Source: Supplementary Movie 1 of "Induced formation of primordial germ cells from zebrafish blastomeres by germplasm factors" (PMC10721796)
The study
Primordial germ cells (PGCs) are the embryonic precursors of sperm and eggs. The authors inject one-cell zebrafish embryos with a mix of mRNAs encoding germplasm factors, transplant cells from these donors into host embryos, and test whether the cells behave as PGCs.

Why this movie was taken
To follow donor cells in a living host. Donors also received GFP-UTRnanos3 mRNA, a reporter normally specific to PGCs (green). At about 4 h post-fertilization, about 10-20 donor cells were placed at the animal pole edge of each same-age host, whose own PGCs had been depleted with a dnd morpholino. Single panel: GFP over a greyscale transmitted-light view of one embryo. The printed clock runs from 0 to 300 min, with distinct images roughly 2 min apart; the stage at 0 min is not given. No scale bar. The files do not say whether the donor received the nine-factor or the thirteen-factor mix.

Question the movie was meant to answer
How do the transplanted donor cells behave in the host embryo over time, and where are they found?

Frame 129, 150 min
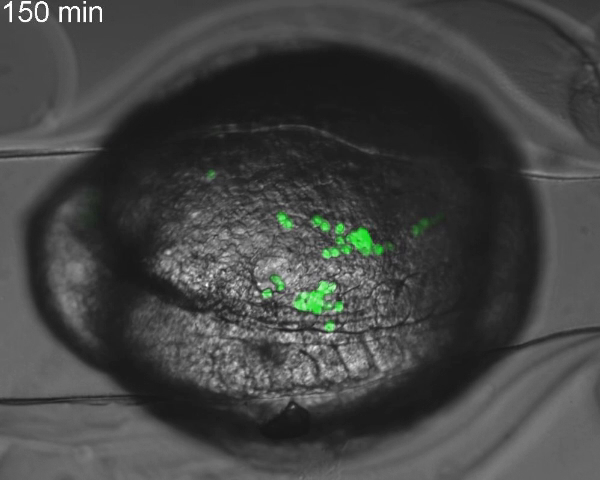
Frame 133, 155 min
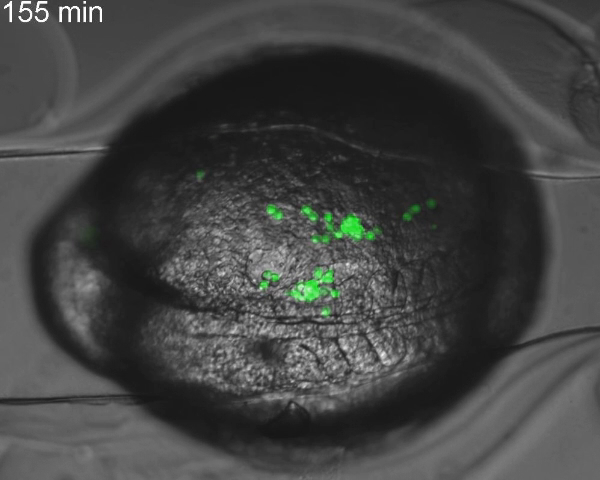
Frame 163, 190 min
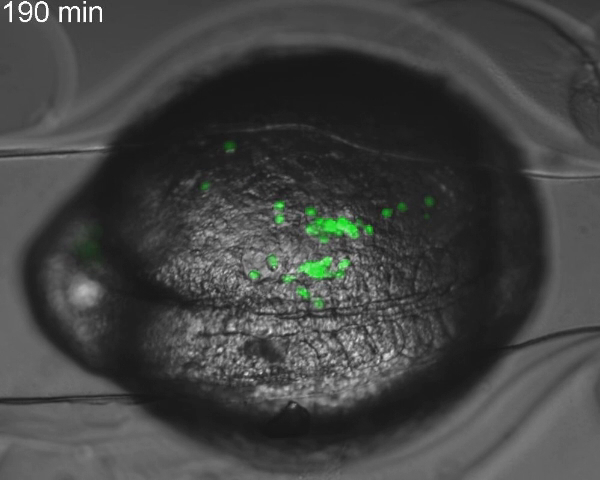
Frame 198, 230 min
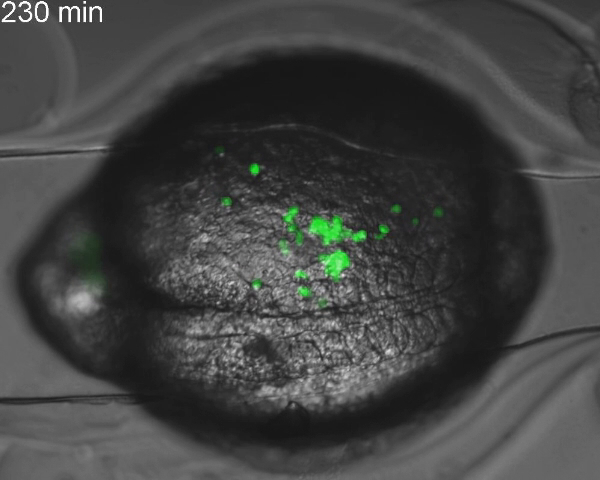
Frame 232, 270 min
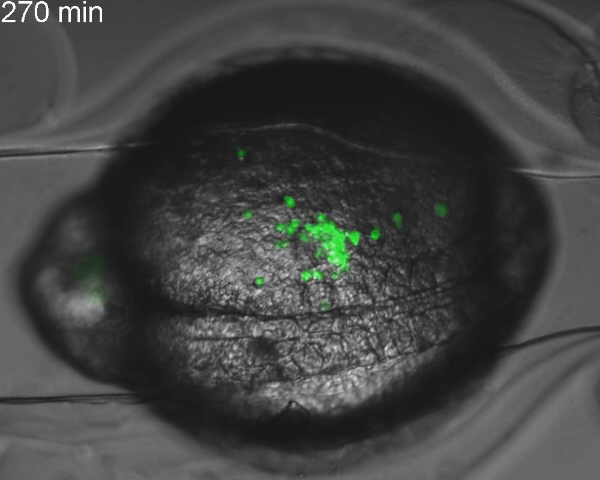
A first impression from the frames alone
Medial donor cells move laterally and lateral cells move medially, meeting at an intermediate position beside the anterior somites. Seen: after the roll, the clump moves away from the axis while outliers of the far group move toward it. By about 285 min most cells form one band parallel to the axis at the level of the anterior somites. Until about 110 min the host's convergence carried cells only toward the axis, so this reversal is hard to explain by that flow. Known: normal zebrafish PGCs gather in lateral domains and avoid the midline. Inference: donor cells that began at the animal pole edge may be reading a mediolateral position, not simply approaching the axis. Alternatives are mutual adhesion drawing the two groups together, residual rolling, or sliding of a deeper layer.

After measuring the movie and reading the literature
Midline graft germ cells move outward, against tissue
In the two movies where it could be measured, many induced germ cells grafted near a zebrafish embryo's midline moved outward, against the inward drift of the visible host tissue, and merged with grafted cells lying further out.

Zebrafish germ cells normally end up in two groups beside the midline, near the anterior somites. Do grafted induced germ cells ride the host tissue there, or move by themselves? The decisive tests, namely uninduced donor cells, labelled host nuclei in 3D, cue mutants and a medial graft alone, are not in these movies, so cause is untested.

Here the donor cells lie in two groups on one side, one beside the axis and one further out. The embryo rolls shortly before 155 min, so I measured only afterwards, from the tracked midline edge. The single medial clump moved from 37 to 53 px by 215 min, then merged with the outer group. GFP area within 60 px of the axis fell from 48% to 17%, and the 60-90 px band rose from 17% to 68%. Growth of 13% cannot produce this. About 40% of the medial area nevertheless stayed within 60 px.

The first reader would have withdrawn the claim if adjacent host tissue did the same. It did not: texture matching, checked with a planted shift, shows host tissue at the clump moving toward the axis, 34 to about 26 px. Cells carried by it would still have 48% of their area near the axis. The texture may, however, lie at another depth.

The other half, lateral cells moving inward, is weak in this movie. The outer group moves only about 5 px more than the host around it, which is not clearly above the jitter of the axis trace; 1 outlier moves inward much faster. Movie 6, with another species' induced cells, is clearer. Its spread across the axis halves from 42 to 20 px while host drift predicts 37. The innermost cells move outward, and the outermost end at 96 px where drift predicts 121. So in Movie 6 cells gather from both sides.

Thus 2 of 2 testable movies show medial cells leaving the axis against visible host drift. Movies 4 and 5 start with cells already lateral and Movie 2 shows no axis. Homing to a lateral target fits best, but Movie 6's two-sided gathering also suits mutual attraction, which I cannot exclude.

The paper shows both movies as still strips and says the cells reach the genital ridge. The nearest opened paper already has the anterior-somite stop and grafted eel germ cells gathering beside zebrafish somites; avoidance of the notochord and gut is also known. What is left is the measured outward path of induced cells against visible host tissue: a new case of ordinary germ-cell targeting, not a new principle.

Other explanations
1. Mutual adhesion or attraction between the groups: about 28% as main cause. For: the groups fuse; they approach along the body axis too; in Movie 6 both inner and outer cells move toward each other beyond host drift. Against: in the main movie the two groups have near-equal area (1156 and 1252 px) but the far one barely exceeds host drift. Not excluded; a medial graft alone would be needed.

2. Sliding of a deeper layer: about 8%. For: widefield light cannot fix depth. Against: neighbouring cells leave or stay, and the flow would have to converge on one line from both sides in Movie 6.

3. Residual roll or foreshortening: about 3%. The axis edge stays at y 313-322 and the angle-corrected distance still rises.

4. Growth or detection artefact: about 1%. Medial area falls absolutely while the total rises 13%.

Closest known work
Nearest: PMC3171466 (opened). Zebrafish PGCs go to intermediate targets around somites 1-3 at 10.5 hpf, then somites 8-10; eel PGCs grafted into zebrafish blastulae move about the lateral sides of the somites and cluster with host PGCs. Same: grafted germ cells recognise the lateral somite region. Left as new: induced PGCs, with an outward path measured against host tissue drift, in 2 movies.

PMC8260996 (opened): review; Cxcl12a for intermediate and final targets, turning away from notochord and gut. Endogenous PGCs.

PMC4837475 (opened): bilateral clusters kept by repulsion, gut barrier and adhesion at 24-28 hpf. Later stage, maintenance rather than arrival; it also makes PGC adhesion a serious rival.

PMC6106808 (opened): fixed-stage positions, not informative here.

From memory, not opened: classic accounts in which dorsal PGCs leave the midline and gather beside the anterior trunk.

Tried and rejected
Two-group tracking after about 235 min: the fitted medial median falls back from 53 to 42 px as labels swap, so it was replaced by cluster-free distance histograms and a host-carried null. My first reading, that the meeting is one-sided with a passive lateral group, was dropped as a general claim: Movie 6's outer edge moves inward 17 px beyond... host prediction differs as 96 observed against 121 predicted, i.e. 25 px. Residual roll and growth dilution were rejected by axis position and absolute areas. Movie 2 shows no axis. Uninduced donor cells, labelled host nuclei and single-group grafts are not in the movies, so those tests could not be run. Searches for an outward graft movement gave only the papers listed.

